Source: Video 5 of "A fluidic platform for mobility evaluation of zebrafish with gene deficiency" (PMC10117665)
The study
The authors confine single zebrafish, tested at 72 h post-fertilization, in a small droplet on a glass slide. A motor-driven spring knocks on the slide, and the vibration sets up one, two or four recirculating flow zones in the droplet. They test whether fish behaviour in these flows can be used to assess mobility.

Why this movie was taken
It goes with the section on mechanical forces acting on a fish held in different flow patterns. One wild-type fish, apparently untreated, is in a droplet with a single recirculating flow zone. The view is a single greyscale panel from an inverted microscope (probably 4× objective); the fish appears dark, and no fluorescent marker is described for this movie. The flow itself is not labelled. The printed clock runs from 0 to 9 s over 100 frames. No scale bar is shown.

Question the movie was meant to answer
How do the position, orientation and body shape of a wild-type fish behave over time in a droplet with a single recirculating flow?

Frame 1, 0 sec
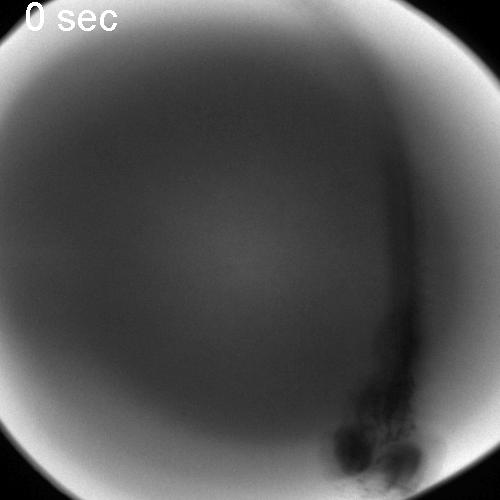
A wild-type zebrafish larva, three days after fertilization, lies in a droplet barely larger than itself, where drag from a single recirculating flow will compete with its own swimming. At this age segmented axial muscle bends the trunk around the stiff notochord, driven by spinal circuits that alternate left and right. Hair cells in the inner ear and lateral line sense vibration and water movement, and hindbrain neurons, including the Mauthner cells, can trigger fast escape bends. In other work, larvae of two to three days swim in infrequent episodes that can last a few seconds; frequent short bouts with glides come at four to five days [PMC7029186]. Dorsal-up balance is only beginning at three days [PMC2941499], and the swim bladder is usually not yet inflated, so posture is poorly stabilized. The experiment asks whether the fish holds its station, turns into the current or is simply carried and bent by it.

For now the fish lies along one side of the droplet, with its head near the margin and its trunk nearly straight, curving gently toward the tail. Melanin makes both eyes dark, and their side-by-side position indicates a roughly dorsal or ventral view, perhaps slightly rolled. The tail fades from view, probably because it lies outside the focal plane. There is no strong C-shaped bend, but one frame cannot show whether the fish is resting, swimming or drifting, or whether flow has begun.

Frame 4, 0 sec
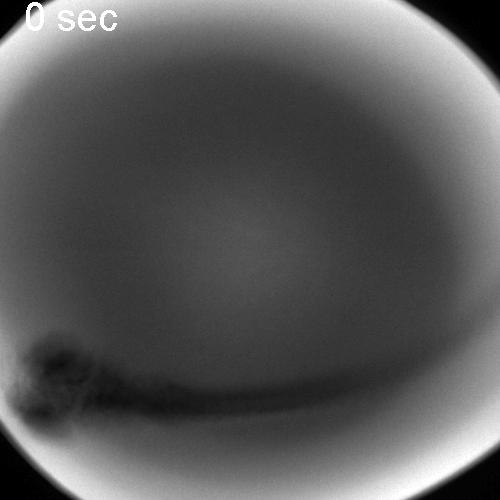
The fish travels head-first around the droplet margin, probably carried by the recirculating flow. In about 0.3 s its body axis turns through nearly a right angle. The head leads in one steady direction and the tail follows along much the same curved path.

The trunk stays in a smooth arc, concave toward the droplet centre, which deepens midway and eases again but never bends the other way. Such a lasting one-sided curve fits a flexible, notochord-stiffened body shaped by curved streamlines and the nearby margin, though sustained muscle contraction on the inner side could add to it. Active swimming is not excluded: in other work, tail beats at this age run at 20 to 40 per second [PMC7029186], too fast for this frame rate. Both eyes stay visible, so the fish has not rolled fully onto its side, but the head blurs, suggesting that it has changed height or tilt. The fish is not holding station; whether it faces downstream is uncertain because the flow itself is unseen.

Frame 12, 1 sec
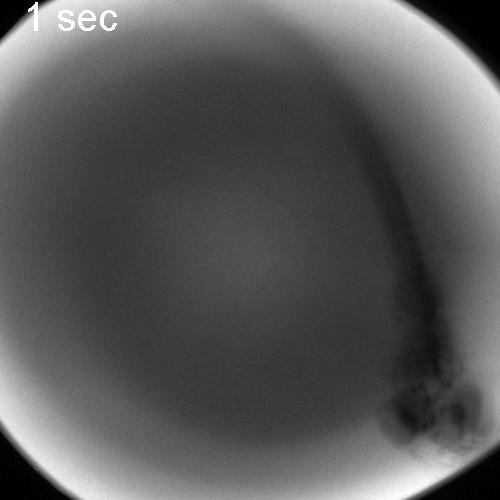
The larva keeps circulating head-first, and its steady one-way orbit fits transport by the vortex, without ruling out swimming. In 0.8 s its head covers a little over seven-tenths of a lap, always in the same direction and at a fairly constant pace. In other work, a swimming episode at this age can last a few seconds [PMC7029186], so a steady pace over less than one second cannot tell carriage from sustained swimming.

The trunk turns in step with the orbit, staying roughly along the circular path. It flattens twice, about half a lap apart, and bows most deeply toward the droplet centre between the two, with no visible left-right alternation. An uneven margin or uneven flow would probably load and unload the flexible body in this way, although sustained muscle tone or tail beats too fast to resolve could contribute.

The eyes overlap more midway, then separate clearly again, so the fish probably rolls or pitches and partly recovers. Righting reflexes or the flow alone could do this. It shows no turn against its direction of travel and no station-holding.

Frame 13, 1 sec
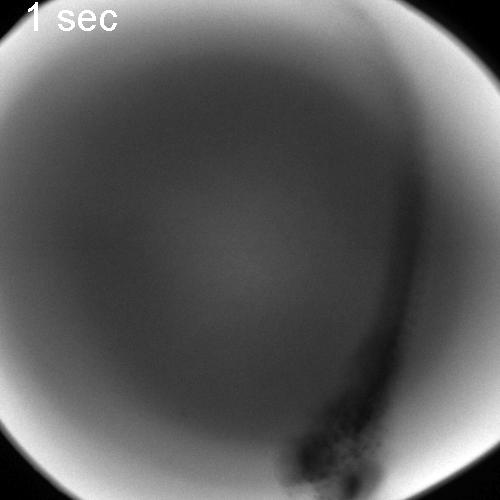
The larva continues its head-first orbit in the same direction, with its head advancing by roughly a twelfth of a lap. Its head and front trunk turn with that path by some 30 to 40 degrees, so the body still lines up with the circle.

The trunk bends a little more, into a smooth arc concave toward the droplet centre. The tail lies closer to the margin than the trunk ahead of it did a moment earlier, so it is not simply retracing the head's path; the whole body is also rotating. Rotation of the surrounding water, with the margin guiding the head inward, would probably do this to a slender, flexible body. A slow contraction of the inner-side muscle could look the same, but there is no sharp C-bend to suggest a Mauthner-type escape.

Both eyes remain side by side at similar spacing, so the fish shows no further clear roll. It makes no visible turn against its travel.

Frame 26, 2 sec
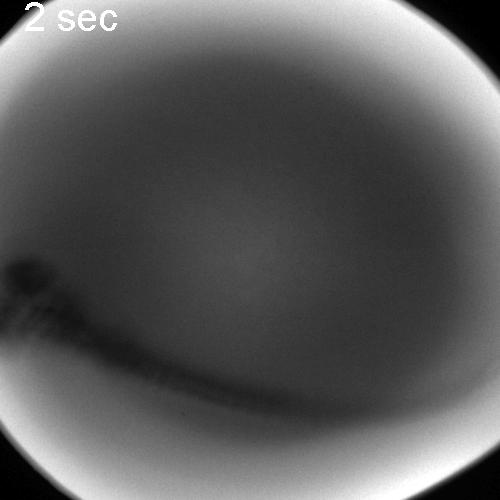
The larva goes round more than one full lap, about 1.3 laps in 1.3 s, so one circuit takes close to 1.0 s. Its head sweeps about 35 degrees per frame on average with no visible pause or reversal, and the body returns to a similar posture when it passes the same part of the margin. That regularity fits vortex transport, but an episode of continuous swimming along the margin, which larvae of this age can sustain for a few seconds, is not excluded.

The head still leads, but that alone does not prove swimming: a passive body carried round in a rotating flow could keep whichever end first pointed forward. The trunk keeps its one-sided bow, flattening at times without reversing, as expected if streamlines and the margin repeatedly load an elastic body, perhaps with some muscle tone.

The eyes separate clearly at some points and blur together at others, so the head is probably changing depth or tilt within the lap. The fish shows no sustained turn against its travel.

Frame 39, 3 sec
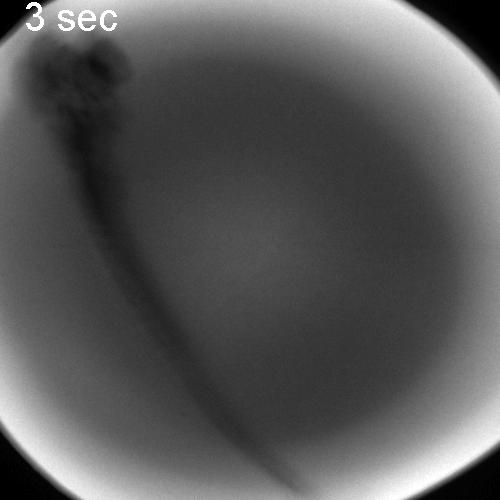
The larva completes another lap and continues about one-sixth of the way into the next, but its pace sags: it averages about 1.1 s per lap against 1.0 s before, and the head's advance drops below 30 degrees per frame toward the end. A weaker circulation, closer contact with the margin or less swimming effort could each cause this, and the movie cannot separate them. It does not stop or turn back. After one circuit, the head returns to the same part of the margin with almost the same trunk curve. Repeated loading of an elastic body by the same streamlines and margin would produce this, although steady swimming along the wall could too.

The trunk bows inward and then flattens into a gentle arc crossing the droplet like a chord, with both eyes visible side by side. The eyes were sharp on the opposite side and are blurred here, so the head's depth or tilt probably changes around the lap.

The fish still shows no sustained turn against its travel. If it moves with the water, little flow passes its skin, probably giving its lateral-line hair cells only a weak cue for turning upstream; inner-ear sensors could still detect the motion.

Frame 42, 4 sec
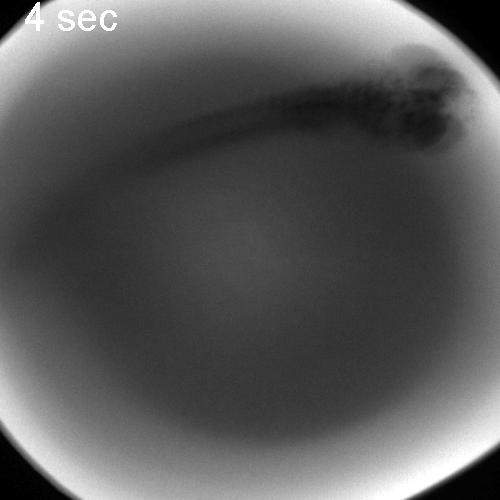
The larva continues its head-first circuit in the same direction, covering about a quarter of a lap in roughly 0.3 s. It is moving again at about its average pace, so vortex transport remains the simplest explanation. The body axis turns by nearly a right angle along with the head. The trunk flattens until it is almost straight, then regains its smooth bow toward the droplet centre. No left-right bending or sharp C-bend appears, although tail beats too fast for this frame rate could be missed.

The new evidence is a change in tilt. At first the head is blurred while the hind trunk is comparatively distinct; now the eyes and speckled head pigment are clearer and the rear body fades. The head and tail have probably shifted in opposite directions relative to the focal plane, so the fish pitches as it circulates. Vertical flow or the curved droplet surface could tip it, and without an inflated swim bladder it would probably resist poorly; an active postural correction is also possible. Both eyes lie to either side of the head again, so it has not rolled fully sideways.

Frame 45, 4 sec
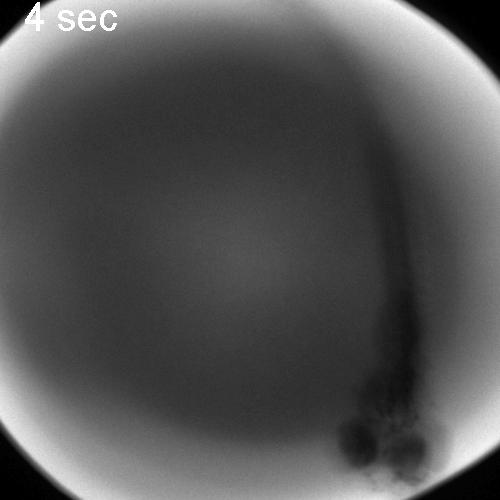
The vortex probably still sets the larva's course: its head covers another quarter lap in 0.3 s, a pace of about 1.1 to 1.2 s per lap, with no surge, pause or reversal. The trunk flattens as it turns, then bows again toward the droplet centre, with the front held fairly straight behind the head and the rear curving along the margin. As such flattening recurs around the lap, it fits an elastic, notochord-stiffened body springing back as bending load from streamlines and margin eases; relaxing inner-side muscle could look the same.

The head's posture also shifts. The eyes were close together and partly blurred, and now stand apart as two distinct discs, so the head has probably rolled or pitched toward a more level dorsal or ventral view. From other work, larvae at three days sense head tilt through the utricular otolith, while rotation about a vertical axis evokes no eye response because the semicircular canals are immature [PMC2941499]. The fish may therefore sense its turning poorly, although no righting movement can be separated from passive tumbling here.

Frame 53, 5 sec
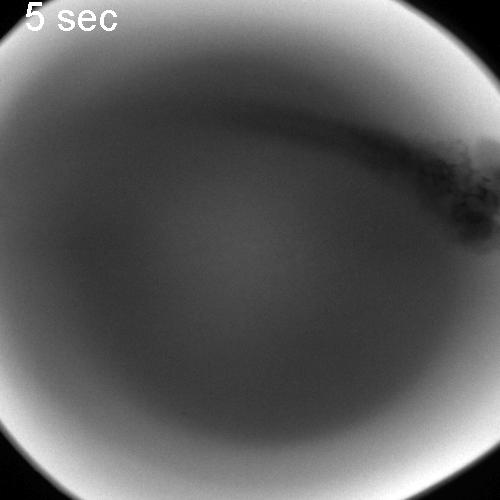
The larva rides the circulation for about four-fifths of another lap in 0.8 s, or roughly 1.0 s per lap. Its head advances some 30 to 40 degrees per frame without a stall or reversal, slightly faster than in the preceding lap, so the vortex probably still sets its pace.

The trunk bows and flattens twice around the lap and stays concave toward the droplet centre throughout. Bending tied to place suits an elastic trunk and notochord loaded by curved flow and margin, though a muscle contribution cannot be excluded.

The head is blurred along one side of the lap, then its melanophores sharpen on the other while the tail fades, so the fish probably pitches or changes depth as it travels. In the current frame the head meets the edge of view and the outer eye is partly cut off, so roll cannot be judged. No escape bend or upstream turn appears.

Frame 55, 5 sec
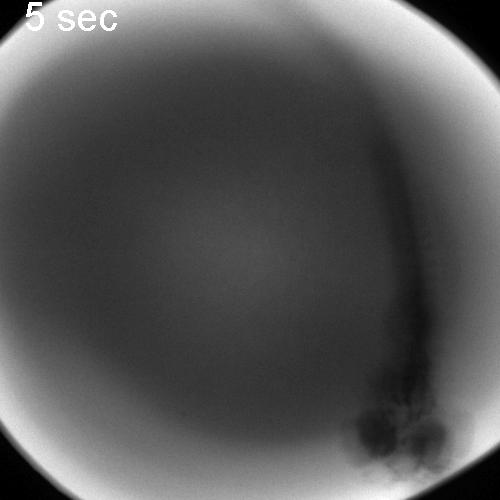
The larva is carried head-first through roughly another sixth of a lap in about 0.2 s, within the range of its earlier pace, so vortex transport remains the simplest account. Its body axis turns by about 60 degrees along with the head, without a surge, pause or turn against the travel.

The trunk flattens slightly midway, then bows again toward the droplet centre as the head nears the next part of the margin. That suits an elastic, notochord-stiffened body being unloaded and reloaded by curved flow and the wall, though slow contraction of inner-side muscle could contribute.

Both pigmented eyes now flank the head, so it is in a near dorsal or ventral view with no large roll. The inner eye looks darker, but bright light at the margin could pale the outer one. The tail stays blurred, so head and tail probably still lie at different depths.

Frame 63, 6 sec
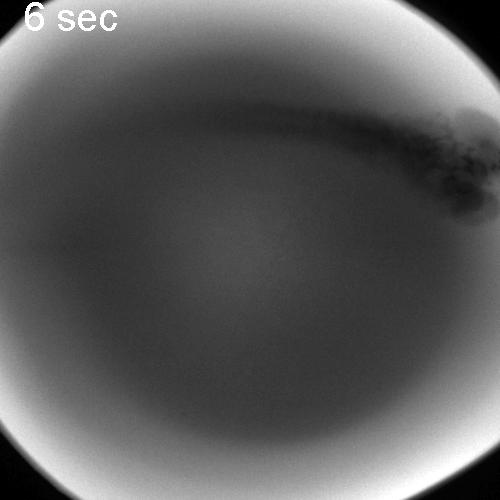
The larva is carried through about four-fifths of another lap in 0.8 s, its head advancing by about 35 degrees per frame on average. This again gives a lap time near 1.0 s and fits a stable vortex setting the pace, though steady swimming is not excluded.

Its tilt appears to repeat with orbital position. The head blurs on one side while the tail sharpens along the margin; on the other the melanophores sharpen and the tail fades. A tilted flow or the sloping droplet surface probably pitches the body at the same place each lap, whereas righting reflexes would be less likely to follow it so closely. Mid-lap the eyes briefly merge, then separate, suggesting a passing roll.

The trunk bows, flattens and bows again, and its front straightens at times while the tail still curves along the margin, so bending probably shifts along the elastic body.

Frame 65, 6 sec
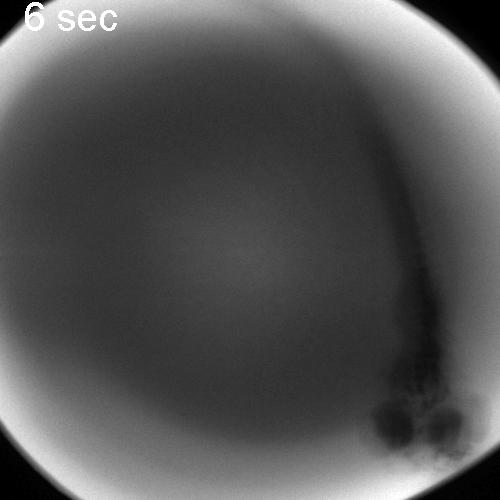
The larva is carried head-first through nearly a fifth of another lap in about 0.2 s, consistent with a lap time of 1.0 to 1.1 s. Its body axis swings by about 60 degrees with the orbit, without any pause or turn against it, so vortex transport remains the simplest account.

The front trunk straightens midway, then the body regains a shallow bow toward the droplet centre as the head closes on the margin. An elastic, notochord-stiffened trunk would flex this way as wall and flow load it, though slow muscle contraction could add to it.

Both eyes end as a well-separated pair, so the head is near a dorsal or ventral view; the single eye seen midway reflects cropping of the outer one, not a roll. Behind the head, a paler bulge lies along the trunk's inner side. It may be yolk exposed by a slight body roll, but the blur leaves this uncertain.

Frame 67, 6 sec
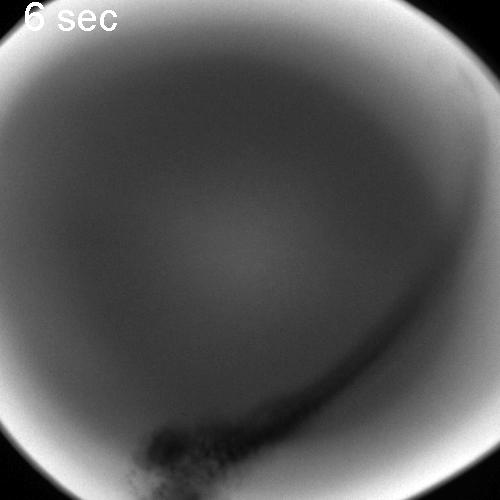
The larva is carried head-first through about another sixth of a lap in roughly 0.2 s, keeping the established pace, so a stable vortex remains the best explanation for its travel. Its front body swings by around 80 degrees, somewhat more than its head advances around the droplet, because the trunk bends as it turns: the shallow bow deepens by about a third into a long, smooth arc concave toward the centre. The tail follows close to the margin. Curved flow and wall contact probably load the elastic, notochord-stiffened axis along its length, though inner-side muscle could assist; there is no sharp C-bend or opposite bend.

The eyes lose their crisp outlines while the thin tail edge becomes faintly visible by the margin. This again suggests that head and tail shift in depth at a set place in the orbit, favouring flow-driven pitching over a righting response, although the tail is also easier to see against the bright margin. The outer eye is cropped, so roll cannot be judged. A faint shoulder persists on the trunk's inner side behind the head, compatible with yolk but still too blurred to identify.

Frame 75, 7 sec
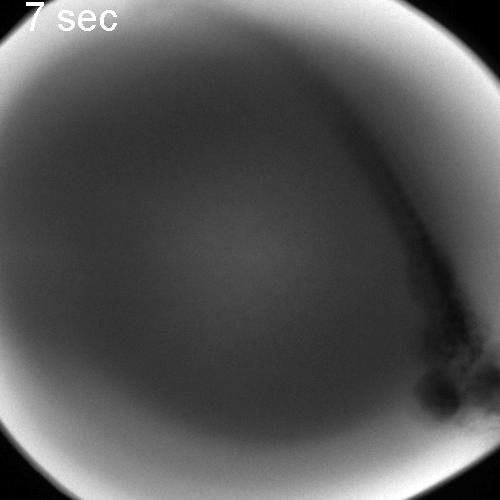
The larva is carried head-first through about four-fifths of another lap in 0.8 s. Its head advances about 35 degrees per frame on average without a stall or reversal, so a lap still takes 1.0 to 1.1 s and a stable vortex best explains the pace, though steady wall-following swimming is not excluded.

The body repeats its posture cycle. Head blur with a clear tail along the margin gives way to crisp eyes and melanophores with a fading tail on the other side. Pitch tied this closely to orbital position suggests flow or droplet shape tips the fish, rather than a righting reflex. The trunk flattens, bows again as the head passes the far side, and flattens once more into a shallow inward curve, as expected if an elastic axis is loaded and unloaded twice in a lap.

The eyes end well separated, and the paler bulge behind the head reappears on the trunk's inner side, opposite the darker, pigmented outer edge. Its return at this phase makes yolk exposed by a slight, recurrent roll more likely, although its outline remains soft.

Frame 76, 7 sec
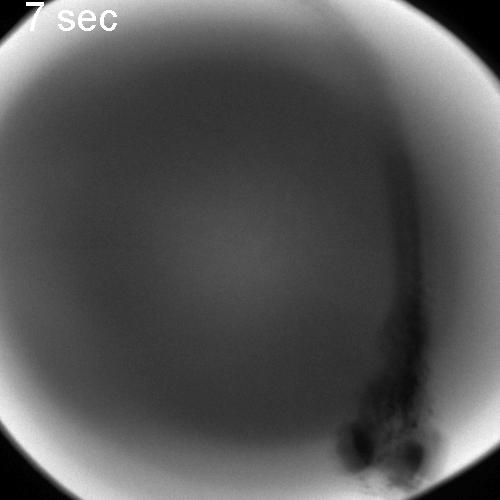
The larva is still being carried head-first in the same direction, its head advancing about one-fifteenth of a lap in 0.1 s. That is below its average of about 33 degrees per frame, but on earlier laps it also took short steps in this sector, so the circulation is probably slower here or the orbit off-centre, with no sign of the fish resisting it. The front body turns by about 30 degrees, while the whole trunk keeps its shallow bow toward the droplet centre, probably because streamlines and the margin continue to load the elastic, notochord-stiffened axis.

The main change is in the head. The eyes were soft, nearly uniform discs, and each now shows a dense core with a paler outer rim, while nearby melanophores sharpen and the tail stays faint. The head has probably pitched or shifted toward the focal plane. In zebrafish this age retinal pigment already covers most of the eye, so light and viewing angle probably make the rims look pale. Both eyes are fully in view, so no large roll is evident. The bulge behind the inner eye persists but now looks darker and speckled, so pigmented flank skin may contribute as well as yolk.

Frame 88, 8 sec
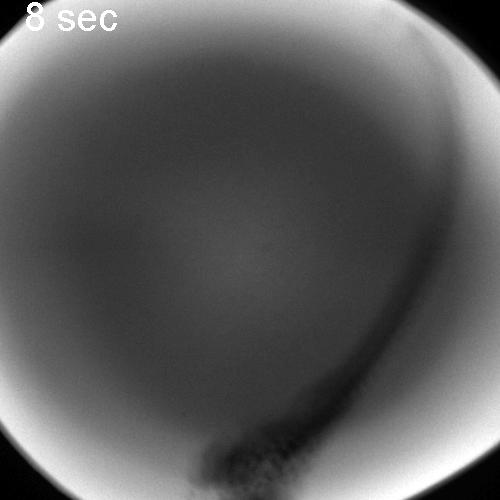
The vortex probably still carries the larva: its head completes one lap and about a tenth of the next in 1.2 s, in the same direction with no stall. That puts the lap time near 1.1 s. The head advances a little faster on the far side, as it did on earlier laps, so uneven circulation or an off-centre orbit is likelier than a brief burst of swimming.

The posture cycle repeats. The eyes' dense cores with paler outer rims reappear near the same phase, as expected if light and viewing angle produce them. The eyes then blur, although speckled head pigment remains, while the thin tail emerges along the margin, again suggesting recurrent pitching.

The trunk finishes in a long inward arc, with no sharp C-bend. Flow and wall contact probably bend this elastic axis, perhaps with muscle tone.

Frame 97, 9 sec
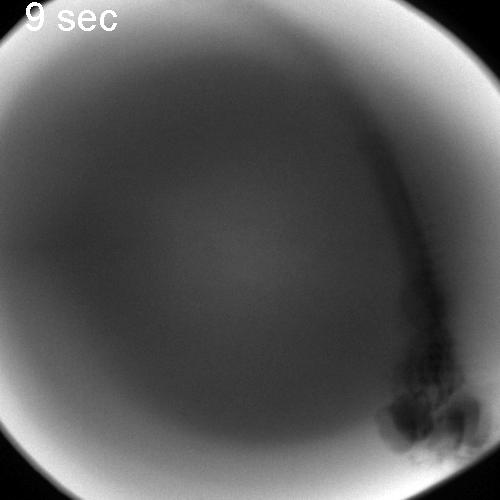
The vortex probably carries the larva through another six-sevenths of a lap in 0.9 s, which implies a lap of about 1.0 to 1.1 s, in line with its usual pace. Its head advances 30 to 40 degrees per frame, quickening slightly midway without a stall or reversal. This change recurs at the same place on each lap, which fits an uneven circulation or off-centre orbit better than a strong swimming burst, though gentle continuous swimming cannot be excluded.

The fish repeats its pitch cycle: the tail sharpens along the margin while the head blurs, then the eyes and melanophores sharpen as the tail fades. The trunk flattens and bows inward again, never reversing its bend, as expected of an elastic notochord and muscle under curved flow and wall load.

The eyes finish well separated, with dense cores and paler outer parts, and the soft bulge returns on the trunk's inner side. Their recurrence near this phase supports an orbit-linked change in posture rather than a separate righting response.

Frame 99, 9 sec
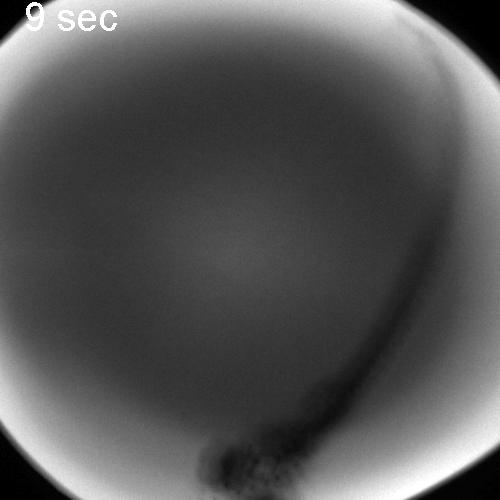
The larva is still carried head-first by what is probably a stable vortex, moving about one-eighth of a lap in 0.2 s. That is about 25 degrees per frame, slower than its average of 33 degrees, but it has slowed in this sector on each lap, so it probably marks a slower part of an uneven or off-centre orbit.

The trunk keeps its inward arc, and the thin tail emerges along the margin. The eyes soften and the outer one is cropped, so the pitch cycle appears to recur, but roll cannot be judged.

So far the fish has made about nine laps without visible station-holding, reversal or C-bend. Its posture repeats with orbital position, best explained by flow and margin loading an elastic, notochord-stiffened body. Muscle tone or gentle swimming may contribute; without an immobilized fish or tracked water, their share remains unknown.

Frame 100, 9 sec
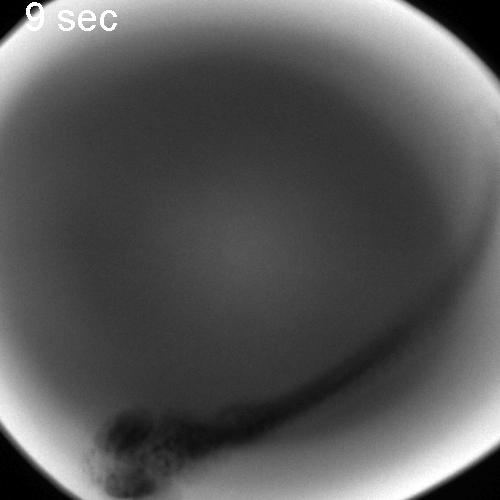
The vortex probably still carries the larva head-first as the recording ends, with its head advancing about 30 degrees, or one-twelfth of a lap, in the last 0.1 s. The fish picks up toward its usual pace after the slower sector, without the abrupt jump expected from a strong swimming burst.

The trunk turns by a similar amount and keeps its long arc concave toward the droplet centre, while the tail follows the margin. The body therefore rotates almost as a unit, as expected if curved flow and the wall hold an elastic, notochord-stiffened axis in a bend; steady inner-side muscle tone could contribute.

Both eyes are visible again on either side of the speckled head, so the outer eye's earlier disappearance was probably cropping, with no large roll. The soft inner-side shoulder behind the head persists, but yolk and flank tissue remain indistinguishable.

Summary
A three-day-old zebrafish larva can propel itself by alternating left and right contractions of trunk muscle around an elastic notochord. Here the droplet's vortex probably sets its course. From 0 to 9.9 s the larva circles head-first near the margin in one direction, completing about 9.2 laps of roughly 1.07 s each (1.0 to 1.2 s, slowest around 3 to 4 s). It makes no visible stop or reversal. Within each lap it moves about a third faster on one side of the droplet than on another, which suggests uneven flow or an off-centre orbit. In a companion movie of wild-type fish in a small pool, described as unstimulated, the fish also run head-first along the wall but pause or reverse their circling repeatedly. At this age swimming episodes can last a few seconds but are infrequent [PMC7029186], so nine unbroken laps are more telling than any single steady one.

Its trunk stays concave toward the droplet centre, never visibly bending the other way. It tends to flatten twice per lap, at roughly opposite sides of the orbit, and to bow more deeply between. Curved flow and contact with an uneven margin probably load an elastic axis, perhaps with some muscle tone. The fish also appears to pitch each lap: the eyes and head melanophores are distinct in one sector (0, 5 and 7 s), while the head blurs in the opposite one (3 s). Without an inflated swim bladder, which is usual at this age, it would probably resist such tipping poorly.

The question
The movie answers this partly. Position and orientation are clear: the fish stays near the margin, orbits without stopping, and turns its body axis with the orbit, without holding station. Body shape is a one-sided inward bow that flattens and returns with orbital phase. Similar postures at 0, 5 and 7 s show the recurrence; 3 s shows the gentle chord-like arc on the far side, and 9 s the longer arc with the tail along the margin.

The cause is unresolved. The flow is unlabelled, so the fish's speed and heading relative to the water are unknown, and 10 frames per second cannot resolve tail beats, which run at 20 to 40 per second at this age [PMC7029186]. Passive transport is favoured, not proved.

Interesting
First, pitching appears locked to the orbit: the head blurs in the same sector lap after lap. Flow or droplet shape may tip the fish at a fixed place, rather than a vestibular righting response. I am moderately confident, because an uneven focal depth across the droplet could mimic it. Side-view imaging of live and anaesthetized larvae would test this.

Second, the bow never visibly reverses, and its depth follows orbital position. It may be passive bending or sustained inner-side tone. Passive loading seems likelier, with low to moderate confidence. Compare anaesthetized or muscle-paralysed larvae, and repeat with the vortex reversed: passive bending should switch body side.

Third, no escape bend or upstream turn appears despite the knocking. The fish may have habituated, or drifting with the water may weaken lateral-line cues. My confidence is low, since a C-bend lasting milliseconds could fall between frames. High-speed video, Mauthner-cell calcium imaging in a restrained fish given the same vibration, tracer beads and lateral-line hair-cell ablation could separate these.

